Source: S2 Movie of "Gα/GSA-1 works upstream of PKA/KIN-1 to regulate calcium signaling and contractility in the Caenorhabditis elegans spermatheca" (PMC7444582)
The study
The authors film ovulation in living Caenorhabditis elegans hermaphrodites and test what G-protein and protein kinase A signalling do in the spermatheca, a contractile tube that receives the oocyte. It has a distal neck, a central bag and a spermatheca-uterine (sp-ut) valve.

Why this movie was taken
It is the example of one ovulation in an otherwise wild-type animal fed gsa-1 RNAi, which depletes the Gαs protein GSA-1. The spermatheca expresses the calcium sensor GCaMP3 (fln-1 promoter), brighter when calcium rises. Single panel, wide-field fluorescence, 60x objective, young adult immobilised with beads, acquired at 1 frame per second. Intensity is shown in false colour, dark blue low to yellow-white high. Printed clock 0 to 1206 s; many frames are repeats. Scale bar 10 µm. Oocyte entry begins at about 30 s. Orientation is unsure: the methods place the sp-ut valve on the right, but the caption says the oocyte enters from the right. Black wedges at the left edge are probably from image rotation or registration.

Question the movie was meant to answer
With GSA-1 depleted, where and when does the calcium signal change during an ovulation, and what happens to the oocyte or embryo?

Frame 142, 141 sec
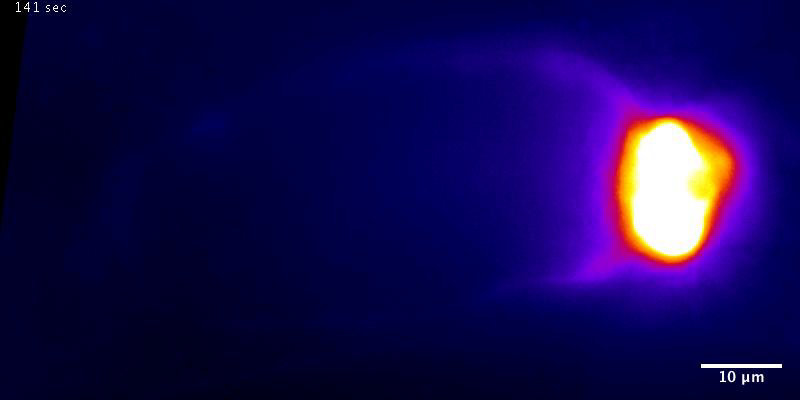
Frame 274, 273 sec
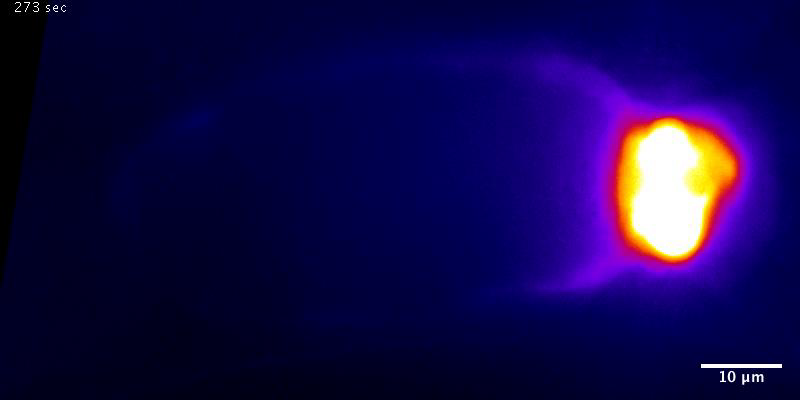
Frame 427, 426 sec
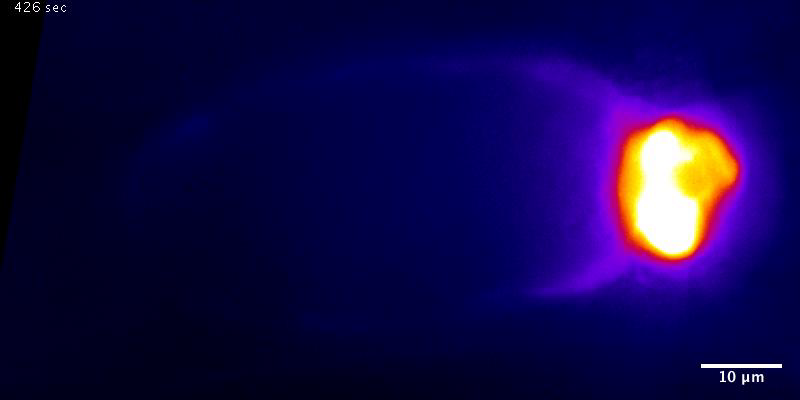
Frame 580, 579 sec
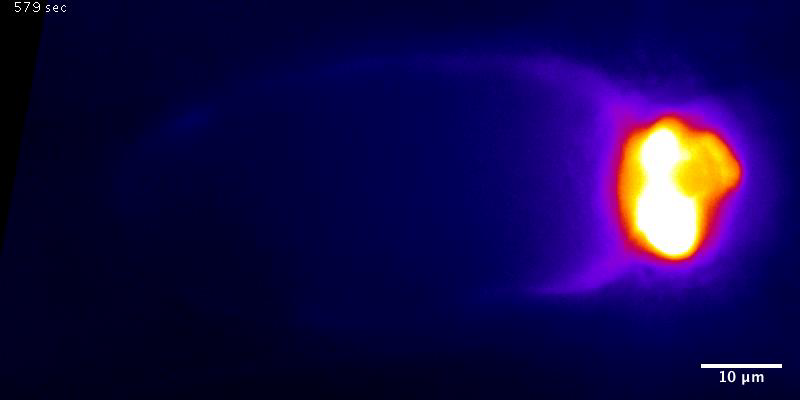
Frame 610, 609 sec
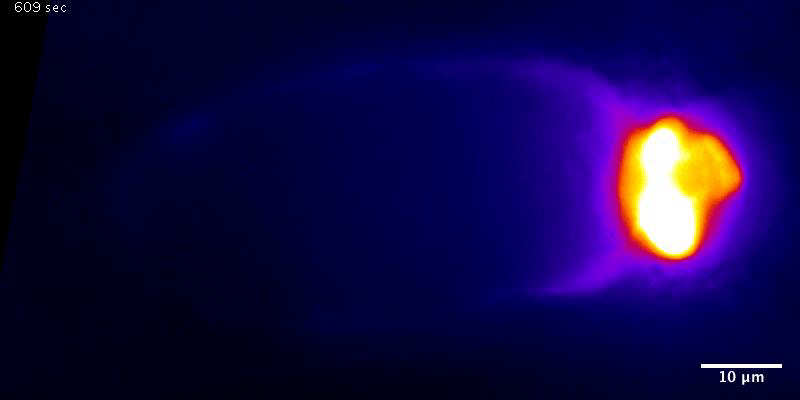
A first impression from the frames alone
A roughly 24 s rhythm of brief proximal pulses rides on the calcium plateau and persists after the bag should have emptied. Seen, as measured in the notes: the unsaturated rim brightens by about 7 to 20% for 3 to 6 s every 20 to 30 s across most of the movie, becoming less regular late, and the sheet does not follow. The contact sheets are too sparse to show the rhythm. Similar brief events at 6 and 33 s precede the main transient. Inference: cells at the valve end may have an oscillator that works without normal GSA-1 and is separate from the sustained release. The printed clock advances in steps of about 3 s, so each pulse spans only one or two independent images. A faster body rhythm could therefore be aliased to 24 s. A movement linked to the defecation cycle (about 45 to 50 s in feeding worms) is another alternative, although its period does not match directly.

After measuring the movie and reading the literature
Rhythmic flashes beside the egg-exit valve
While one worm's egg was stuck in the sperm-storage tube, the womb-side edge of its exit valve brightened briefly about every 24 seconds, and four similar flashes were seen in one control worm, so losing the GSA-1 protein may not be the cause.

First, what could not be tested: these movies have no calcium-insensitive channel and no cell marker, and only one gsa-1(RNAi) animal is available. Which cells flash, and whether the flash is calcium, therefore stays open.

The flashes themselves are real. With GSA-1 depleted, the egg stays trapped and the exit tissue stays bright. On that plateau the uterine-side rim pulses 45 times, plus one off-beat event at 612 s. Before 1000 s the interval is 23.7 s with an SD of 3.4 s; later it is about 41 s. Egg, stretched bag wall and background barely change, so the lamp is not flickering.

The brightening is strongest in two patches on the uterine flank. The valve core is mostly saturated. Late, unsaturated checks are mixed: the upper lobe fell in four of five pulses, on a falling baseline, while the lower lobe rose in three of five. The upper-right lobe and left rim also rise. In one kin-1(RNAi) animal, 13 averaged flashes form a patch beyond the valve mass while the valve lobe does not brighten. They were picked from that side, so location is partly circular, and their timing is irregular.

In one control animal filmed at true 1 Hz, an isolated uterine-side spot flashes at 409, 431, 457 and 482 s, each for one or two seconds. Three matching intervals make aliasing less likely and suggest that the beat does not require GSA-1 loss. The spot was chosen after viewing, no such beat was found at that animal's valve flank or during dwell, and one flash coincides with a change in the valve mass that focus or shape could cause. Linking spot and flank is inference. FLN-1 is present in the uterus, which makes a uterine source plausible.

The interpretation is therefore partly supported: the flashes are distinct from the plateau and occur under gsa-1 RNAi, but a valve-cell oscillator is not the best source. Movement is a serious rival: the valve window shifts 0.65 against 0.18 pixel at pulses.

Figures 1, S3 and S4 show near-flat traces and faint ripple without comment; S2 Fig, a variance summary, was not opened. The published peak finder needs 0.1 prominence, whereas these average 0.023 F/F0. The nearest paper opened, PMC3650001, describes bag waves and one valve pulse at entry. What is left as new is a brief uterine-side beat seen in two animals. Two-colour, faster imaging with uterine markers would decide.

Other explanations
1. Valve-cell oscillator independent of GSA-1 (first reader), about 20%. For: patches abut the valve; upper-right lobe rises; lower lobe rises in 3 of 5 late pulses. Against: the S3 source is detached. S1 would show only that GSA-1 loss is not required.
2. Periodic movement or defocus as sole cause, about 20-25%. For: displacement and signed wedge change at pulses, 30% of the map explained, S1 431 s map. Against: left and right rims both brighten, the map is focal, displacement is tiny, S3 light appears in a separate patch. Not excluded; registration may itself be pulled by the flash.
3. Aliasing of a faster rhythm by the 3 s clock, under 15%. Against: 3 intervals of 22-26 s at true 1 Hz in S1, but in another animal, so indirect.
4. Defecation coupling. Published period 50-60 s (PMC4657007, abstract) does not match 24 s, but late S2 (41 s) and S3 (27-84 s) are nearer. Not testable here.
5. Egg-laying muscle twitch. PMC5142809 gives about 10 s phasing with body bends in moving worms; the worms here are immobilised. Not testable here.
6. Lamp flicker: excluded by flat oocyte, sheet and background.

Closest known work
Nearest opened: PMC3650001 (passages): same fln-1p::GCaMP system, bag oscillations, one valve pulse at entry, FLN-1 in uterus, and an fln-1p::GFP control without signal change during transit. Left as new: 1-2 s flashes on the uterine side of the valve, 22-26 s apart in the S1 spot. PMC7444582 (source, opened): sustained valve calcium without GSA-1; no rhythm in passages read. PMC12645292 (opened, passages): repetitive spermathecal pulses in gsa-1(gf) and goa-1(lf); not uterine-side. PMC5142809 (opened, passages): vulval-muscle twitches phased about every 10 s; other cells and condition. PMC4657007 (abstract only): defecation period. Eight searches of open-access titles and abstracts, so absence is weak evidence.

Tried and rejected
Moving-ring segmentation in S1 and S3 gave step artefacts and was replaced by fixed or tracked regions. Lower rows of the wedge measure were corrupted by dark pixels and dropped. Lookup inversion for S3 and S4 has a larger residual (5.2), so their intensities are approximate. S1 dwell single-frame jumps (e.g. 170, 249 s) are mixed with registration error and not counted. S1 valve-flank regions gave isolated peaks (426, 438, 441 s) and no beat. S4 right margin correlates with the bag (0.42). S3 peaks after 1250 s (15-36 s apart) overlap embryo re-entry and were left out of the map.

